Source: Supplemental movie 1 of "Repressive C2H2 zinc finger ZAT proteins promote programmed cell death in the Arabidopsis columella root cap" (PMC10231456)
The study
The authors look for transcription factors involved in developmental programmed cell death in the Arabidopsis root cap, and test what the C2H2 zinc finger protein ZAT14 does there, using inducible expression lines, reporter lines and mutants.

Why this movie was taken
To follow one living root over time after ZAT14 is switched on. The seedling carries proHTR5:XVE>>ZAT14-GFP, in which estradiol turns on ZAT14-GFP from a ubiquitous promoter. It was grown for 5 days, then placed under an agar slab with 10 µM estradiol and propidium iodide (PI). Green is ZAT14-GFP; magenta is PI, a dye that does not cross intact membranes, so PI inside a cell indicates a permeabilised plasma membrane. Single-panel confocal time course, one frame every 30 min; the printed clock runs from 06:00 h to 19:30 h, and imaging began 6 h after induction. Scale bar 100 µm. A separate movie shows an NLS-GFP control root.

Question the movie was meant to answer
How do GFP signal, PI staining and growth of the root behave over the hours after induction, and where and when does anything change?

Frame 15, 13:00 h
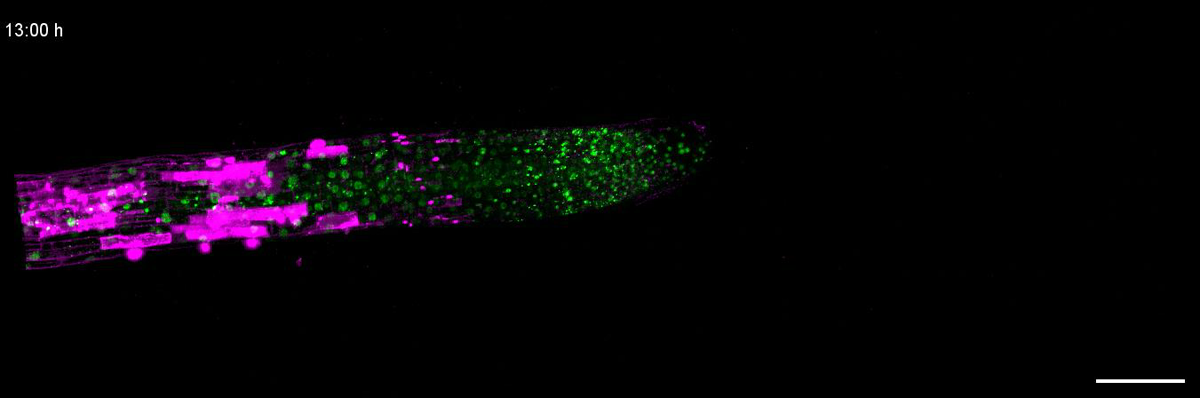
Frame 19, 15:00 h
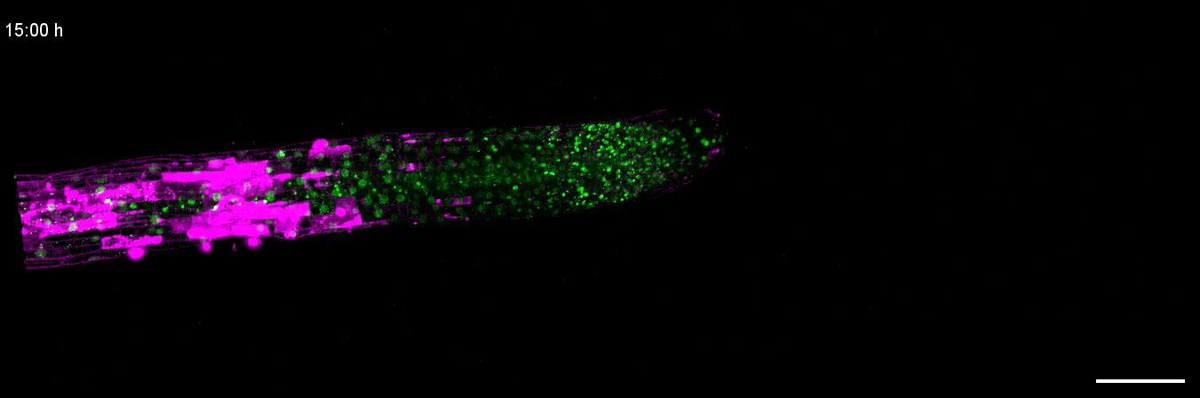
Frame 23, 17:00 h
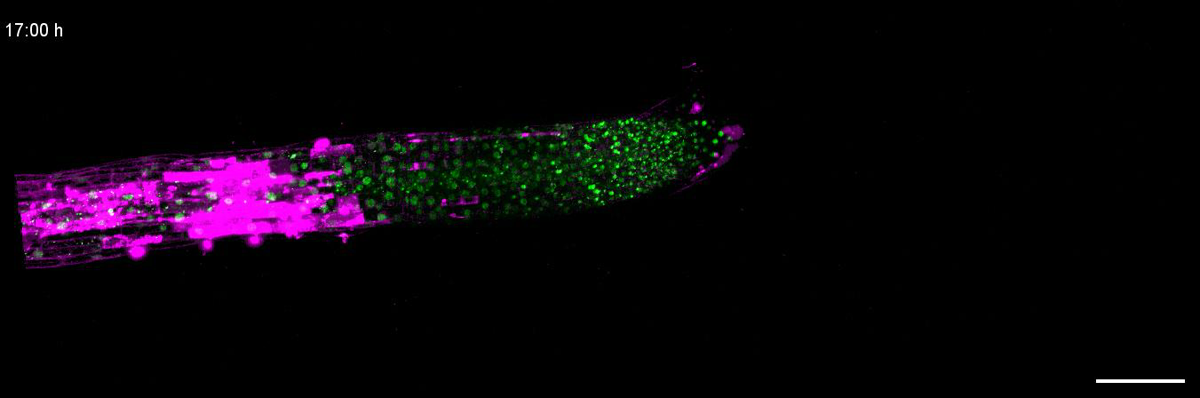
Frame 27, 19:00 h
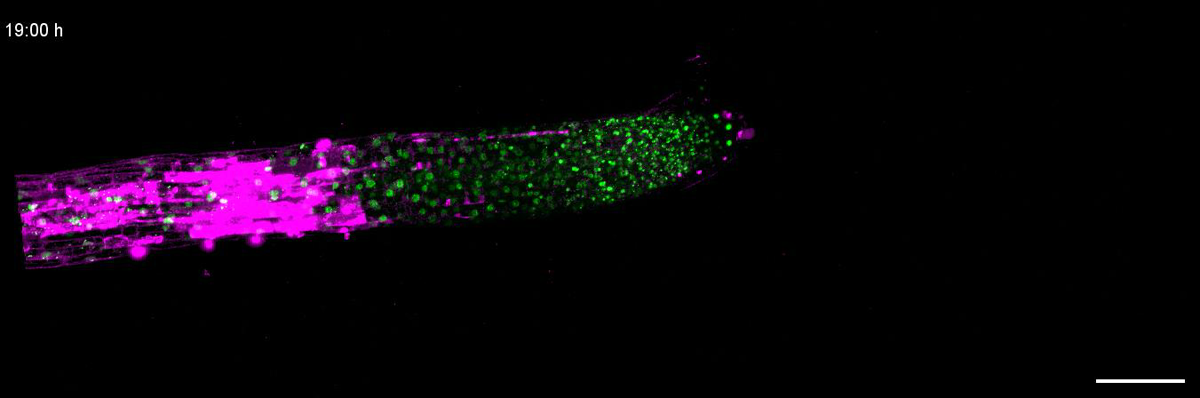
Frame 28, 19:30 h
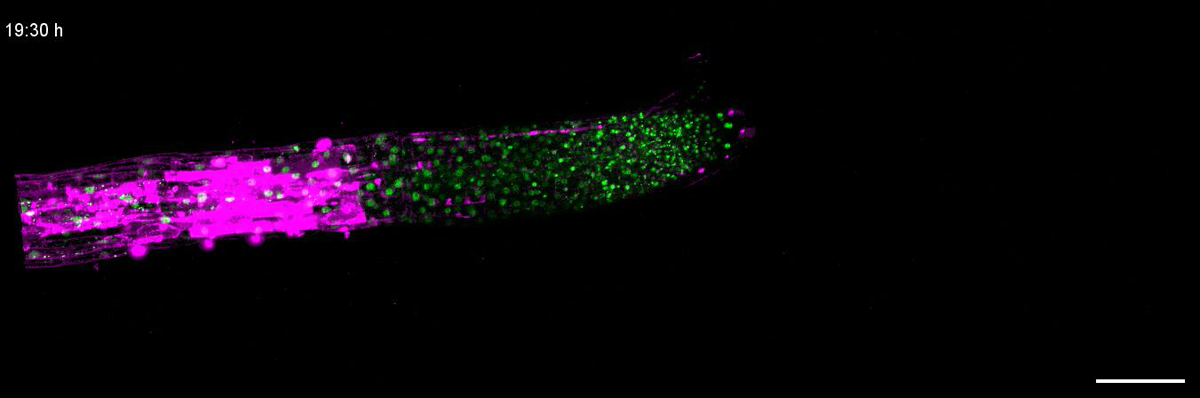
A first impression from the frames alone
The leading edge of whole-cell death stops while ZAT14-positive cells ahead survive. Frames: the flank cell filling from 12:30 h remains the leading edge to 19:30 h and by 16:00 h ends at a sharp oblique boundary. Cells just ahead carry bright nuclear ZAT14-GFP but mostly exclude PI for about seven hours. Growth is almost stopped in the same period. Inference: cells may need to complete an elongation or differentiation step to become competent to die, so growth arrest would stop the supply of competent cells. Nuclear ZAT14 is therefore not sufficient at this dose and time.

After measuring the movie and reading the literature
Death front pauses, but cells behind keep dying
In one root forced to make the death-promoting protein ZAT14, the foremost point of dead tissue stays about 0.4 mm from the tip for seven hours while cells behind it keep dying up to the same line, and the paper's 48-hour pictures of other roots show the tissue nearer the tip dead as well.

What cannot be decided comes first. There is one ZAT14 root, no manipulation of elongation, no calibrated dose and no movie to 48 h, so the cause of the pause is untested.

After ZAT14-GFP induction the root grows fast until about 08:30 h, halves its speed at about 09:00 h and begins to flood with PI at 09:00-09:30 h. The first reader saw that the foremost flooded point then stays put. That is right: it moves about 22 µm between 12:30 and 19:30 h, roughly half of it passive drift, with the same flank cell leading. Tissue ahead keeps nuclear GFP, and flooded surroundings are found at 0 of 108 nuclei at the start and 1 of 116 at the end of this period, although 6 spots in each frame carry PI, probably from cap remnants. The NLS-GFP control grows on without flooded tissue.

The foremost point hides the other cell files. Four of six bands across the root advance well beyond drift, one moves about with drift and one recedes. Seven of eight newly flooded patches lie behind the line; one small one lies ahead, on the flank. Death slows and fills up to a common line.

The proposed cause, arrested growth cutting off a supply of competent cells, is not supported. In Fig 2E the distal root is PI-free at 24 h and PI-filled to near the cap at 48 h in 5 of 5 death-competent constructs, while growth curves are flat after day 1. These are different roots, one shown per condition, and Supplemental figure 1B scores about 70%, not all, of ZAT14-GFP lines as dead at 7 days. My approximate back-tracking shows survivors had also stretched more than two-fold.

Dose is a live rival. Just ahead of the line, GFP did not differ detectably from tissue about to die (39 versus 48 at 10:00 h, n=11 and 32, p=0.48), but a little further ahead it was about half (25, n=14, p=0.005) and caught up only around 13:30 h. Both regions then remained unflooded for at least six hours. So ZAT14 in the nucleus does not bring prompt death; age and exposure are not separated.

The best reading is a zone-graded delay. The paper shows its 24 h and 48 h states and remarks that root cap cells die later than elongation-zone cells, but does not describe the pause. The nearest other paper I opened, PMC5853930, shows late tip death under water deficit. What is left as new is a short time-course detail in one root.

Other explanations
(1) First reader: growth arrest cuts off the supply of cells that must elongate to die. About 10%. For: the stall coincides with slow growth. Against: distal death by 48 h without measurable growth (5 of 5 constructs, other roots); back-tracked survivors had stretched 2.2-2.5x versus 2.8x for the last tissue to die (approximate, tracking weak in flooded tissue). Differentiation without growth is not excluded. The reader's statement that nuclear ZAT14 is not sufficient holds only for prompt death.
(2) Later or lower ZAT14 exposure distally, about 45% as a contributor (raised after the new test). For: at 410-450, nuclear GFP was clearly lower than in tissue about to die (25, n=14, versus 48, n=32, at 10:00 h; p=0.005), and lower just ahead at 09:30 h too, not significantly (36 versus 50, p=0.06-0.12). Against: 372-410 was indistinguishable from 10:00 h (39 versus 48, n=11 and 32, p=0.48; 54 versus 48, n=15, p=0.88 at 11:30 h), and 410-450 from 13:30 h on, yet neither tissue had flooded by 19:30 h. Small n; no difference detected is not equality.
(3) Cells ahead already dead but excluding PI: under 3%; GFP retained, tissue still extends slowly; no second dye.
(4) Focus, PI access or display: about 5%.
(5) Zone-specific attenuator: the authors suggest it for root cap only; untested.

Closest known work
PMC10231456 (source, opened): same line, same spatial order of death, and the 48 h outcome. Left as new: only the time course of the edge in Movie 1, a pause of the foremost point with filling behind it, n=1 root.
PMC5853930 (opened at passages): water-deficit cell death reaches the Arabidopsis root apical meristem region at 48 h and is delayed by phytoglobin overexpression; similar late tip death, different trigger, no live front.
Huysmans 2018, Gao 2018 and Yamaguchi 2010 are known to me here only as citations in the source; not opened. Searches found no paper on a stalled ZAT14 death front; they match titles and abstracts only.

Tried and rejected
Repeated frames: rejected. Weak PI flooding hidden by display: rejected at x3. Complete stop of death: rejected, 7 new patches behind the line and 4 of 6 bands advancing. Edge equals onset of elongation: not supported, approximate tracking. GFP step at the line: not detected for 372-410, but present for 410-450 before about 13:00 h, so dose is kept as a rival. The earlier wording that no nucleus ahead was PI-positive was too wide and is withdrawn. Patch tracking has correlations of 0.3-0.5 in flooded tissue.

